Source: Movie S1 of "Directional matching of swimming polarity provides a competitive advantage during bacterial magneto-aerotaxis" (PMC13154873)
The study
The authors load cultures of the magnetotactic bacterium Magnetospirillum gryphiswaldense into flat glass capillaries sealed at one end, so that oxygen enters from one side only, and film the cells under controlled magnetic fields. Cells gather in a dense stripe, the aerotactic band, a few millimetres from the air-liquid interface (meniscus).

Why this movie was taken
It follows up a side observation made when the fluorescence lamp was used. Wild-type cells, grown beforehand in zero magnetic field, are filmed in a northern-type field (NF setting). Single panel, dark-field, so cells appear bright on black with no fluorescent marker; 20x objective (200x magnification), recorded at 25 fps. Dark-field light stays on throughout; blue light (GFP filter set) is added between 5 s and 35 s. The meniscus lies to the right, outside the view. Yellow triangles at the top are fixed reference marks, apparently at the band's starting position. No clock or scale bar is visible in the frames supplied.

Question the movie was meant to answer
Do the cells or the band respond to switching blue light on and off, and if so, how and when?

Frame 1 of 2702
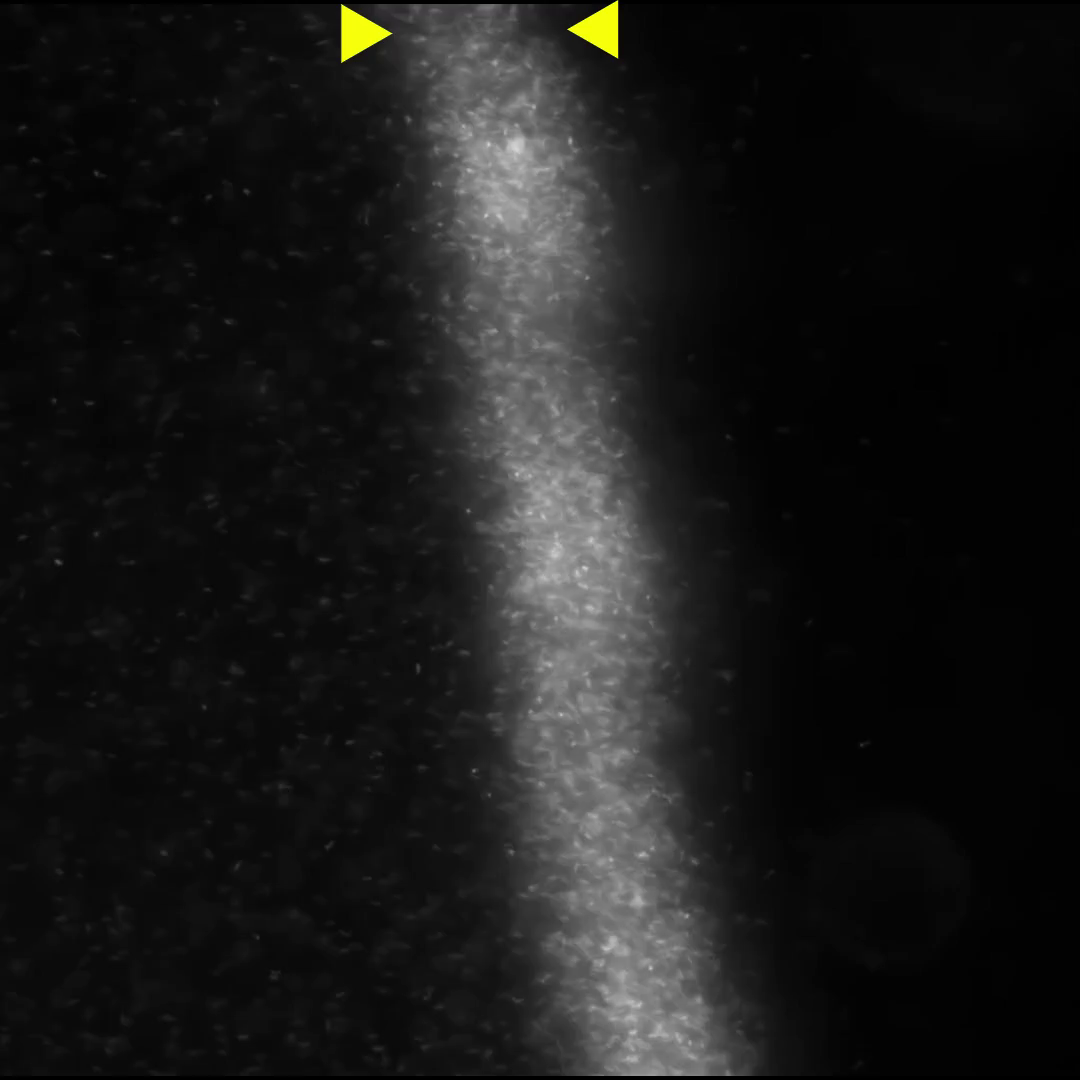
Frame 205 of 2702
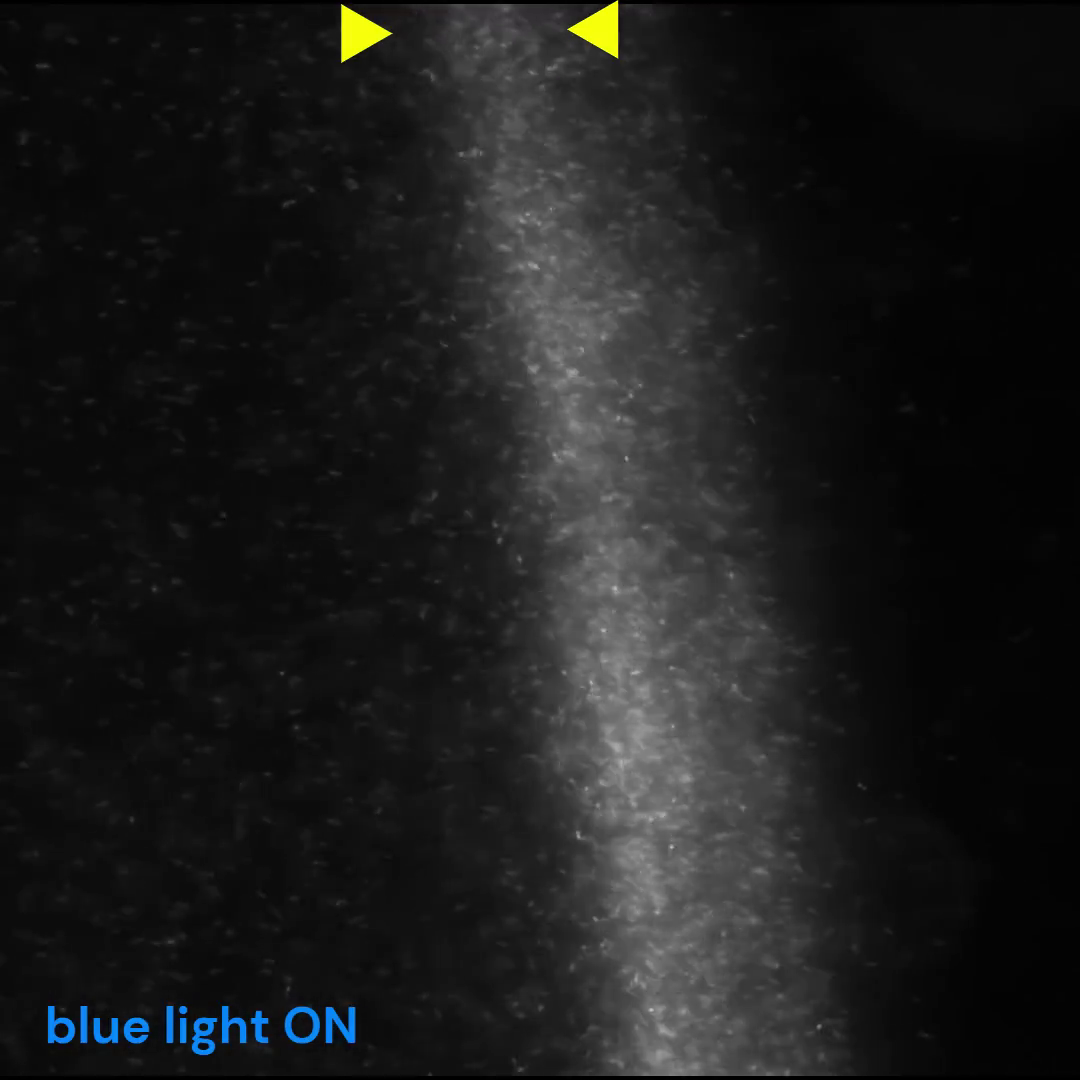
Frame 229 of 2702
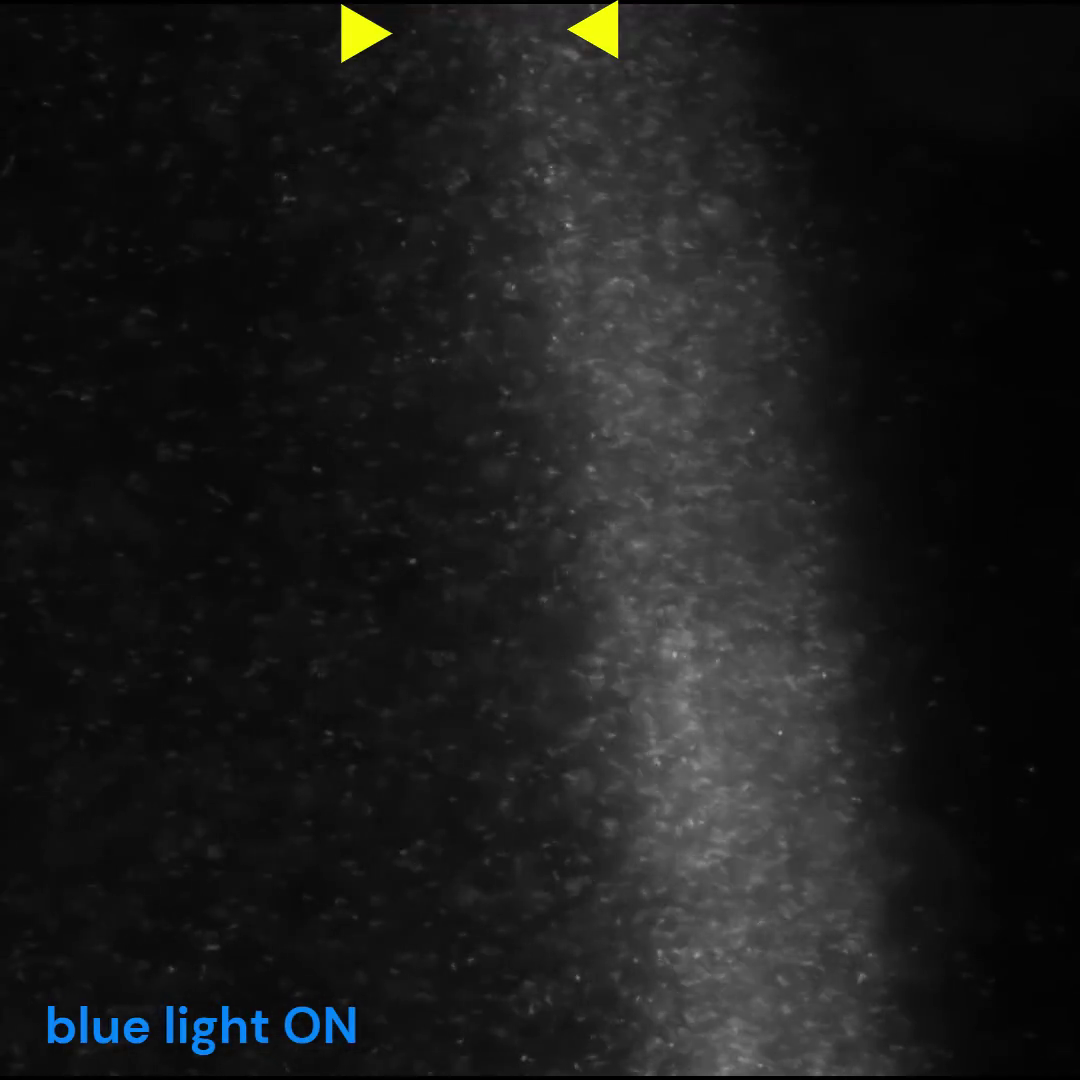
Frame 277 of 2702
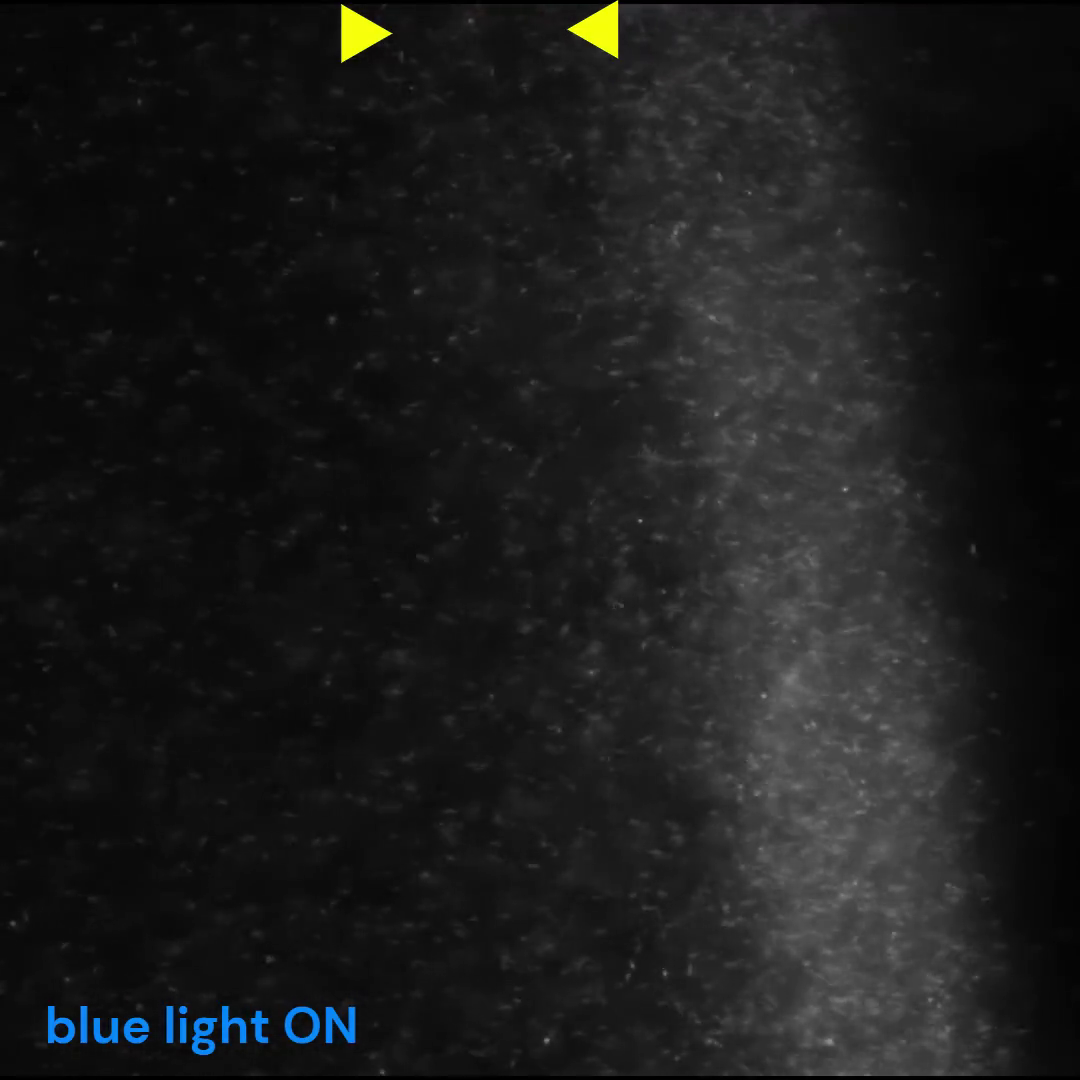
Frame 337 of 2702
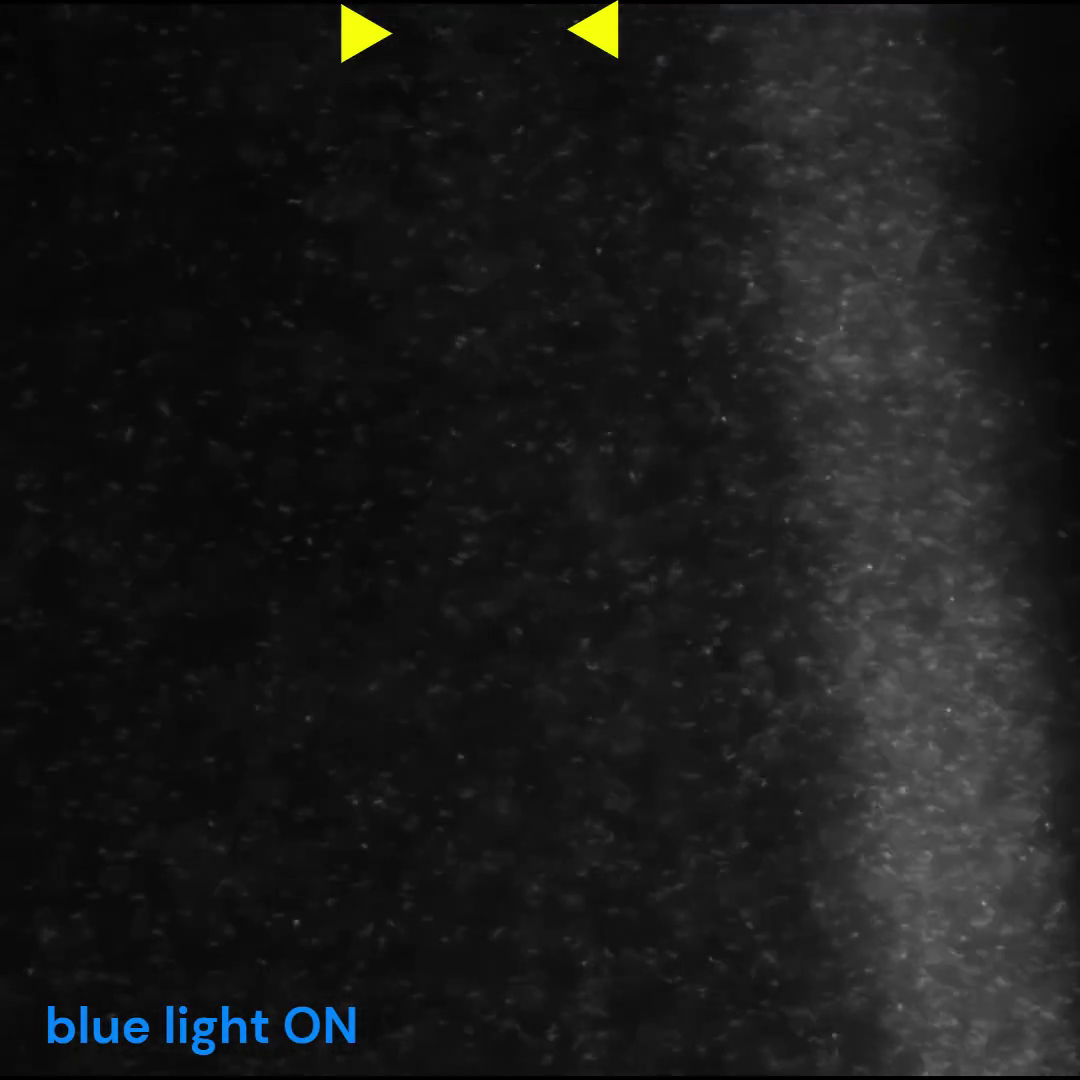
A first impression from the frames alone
Density patches travel the same way at nearly the same speed before the light and after the band re-forms. Seen: patches slide toward the lower end, which is the end of the tilted band nearer the meniscus. The late patch moves steadily from the upper end to past mid-field between frames 2161 and 2701, at about the pace of pre-light patches. More than one patch is often visible, a third to half of the field apart. The same motion after complete displacement argues against a leftover of the light pulse. The earlier notes report that in-focus cells do not go with the patches. Inference: a self-organised travelling density wave, possibly driven by the angle between band, gradient and magnetic field, fits better than transport of clumps.

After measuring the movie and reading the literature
Opposite streams along a tilted magnetic bacterial band
In one movie of one capillary, dense patches slide along a leaning band of magnetic bacteria on the side where cells stream the same way at about 10 micrometres per second, while cells on the other side stream the opposite way; why this happens is untested.

Limits first: this is one wild-type movie of one capillary. The only other wild-type movie, S4, shows no travelling patches (best shifts 0-8 px), but static lumps and sparse sampling make it uninterpretable. Beads, field rotation, a band leaning the other way and a tilted non-magnetic band were not available.

The patches are real. Four of four (two before the light, two late) slide toward the lower end. Before the light they move at about 0.7 px/frame; the clear late one at 1.1. At 0.31 um/px and ~30 frames/s that is 6-7 and 10 um/s: same direction, similar but unequal speed. They precede the light, so they are not its after-effect.

Correlating fine texture in strips parallel to the band shows two opposite streams: up at about 9 um/s on the far side, down at about 11 um/s on the meniscus side. They fade within roughly 100-120 um, vanish when no band is in view and return when it re-forms. This argues against stage drift or chamber-wide convection. Strips at the centre are ambiguous, and those under blue light are weak.

Before the light the patches occupy the middle and meniscus half; the far half shows no travelling pattern. In the late patch, only its meniscus edge moves with it, on weak peaks, while the rest overlies texture moving the other way. Pre-light patches also lag the stream. So the earlier note that cells do not follow patches holds for part of the band. A stream that carries or biases the patches fits best, but a kink shaped by the shear remains open.

Two of two non-magnetic movies lack patches and comparable streams; an injected 9.3 um/s shear was recovered, and the residual drift in well-correlated strips was mostly below 1 um/s. Those bands are almost upright, while the wild-type band leans 9 degrees, so magnetism and tilt cannot be separated.

The mechanism is inference. Field-aligned pushers expel fluid along the field; in a leaning band this gives opposite flow on its flanks, with the observed sense and a decay length plausible for a 100 um deep capillary. Sideways swimming bias is not excluded.

The paper discusses only band displacement; Fig. 7 shows patches unmarked. Fig. S2 shows wild-type bands leaning either way, and Fig. 4 nearly straight mutant bands. The nearest opened result is magneto-convection of confined AMB-1 (PMC7419309), in a different geometry. The decisive test: a band leaning the other way should reverse both streams.

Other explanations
1. Wave or kink growing on the shear layer, travelling with little net transport (close to the first reader's reading): for, the patch straddles the reversal and pre-light speed is below stream speed; against, meniscus-side cells move with it. 0.3 as a contributor, 0.1 alone.
2. Biased swimming rather than fluid flow (sideways drift on each flank, wall or chirality effects, magnetic torque): for, no beads and cells themselves were measured; against, smooth decay beyond the band and zero drift without it. 0.2.
3. Gravity bioconvection or tilted capillary: for, a dense band could sink; against, no lateral flow in S2/S3 bands, and rolls about a vertical sheet would not readily give antisymmetric along-band flow. 0.08.
4. Whole-chamber convection, evaporation or stage drift: against, opposite directions centred on the band and zero without it. 0.03.
5. Residue of the light pulse: patches precede it. 0.02.
6. Compression or duplicates: none among the kept main frames; the S2/S3 duplicates, found in a check, were removed in a check. 0.02.

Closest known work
Nearest, opened in passages: PMC7419309 (Sci Rep 2020), confined M. magneticum AMB-1 in a field normal to a wall forms plumes and self-sustained convection cells from hydrodynamic interactions plus alignment. Same: flow made by magnetically aligned swimmers. Left as new: opposite streams along an aerotactic band of M. gryphiswaldense, with patches travelling on one side.
PMC4077765 (PLoS One 2014, passages opened): M. gryphiswaldense capillary bands under several fields including 45 degrees; the passages read report no along-band flow.
Abstract openings only: PMC6841940 (vortex in droplets), PMC10165807 (patterned extensile stress), PMC6525433 (aerotactic band model). Older magnetotactic band and wave papers outside PMC could not be searched.

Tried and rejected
Averaging texture over the whole band gave only upward drift, which would have suggested that cells move against the patches; splitting the band revealed two streams. Depth circulation was considered and dropped once the reversal was seen across the band, though depth was not resolved. The first ensemble correlation returned nothing. S4 gave near-zero shifts and is confounded. Mutant pre-light strips show a small drift of opposite sign, 0.3-0.7 um/s in most strips and up to 1.3 at two steps; three-step values reach -16.5 um/s but with peaks of only 0.02-0.03, treated as noise. Local tilt against local flow was not tested; left-edge tilt fluctuates widely.

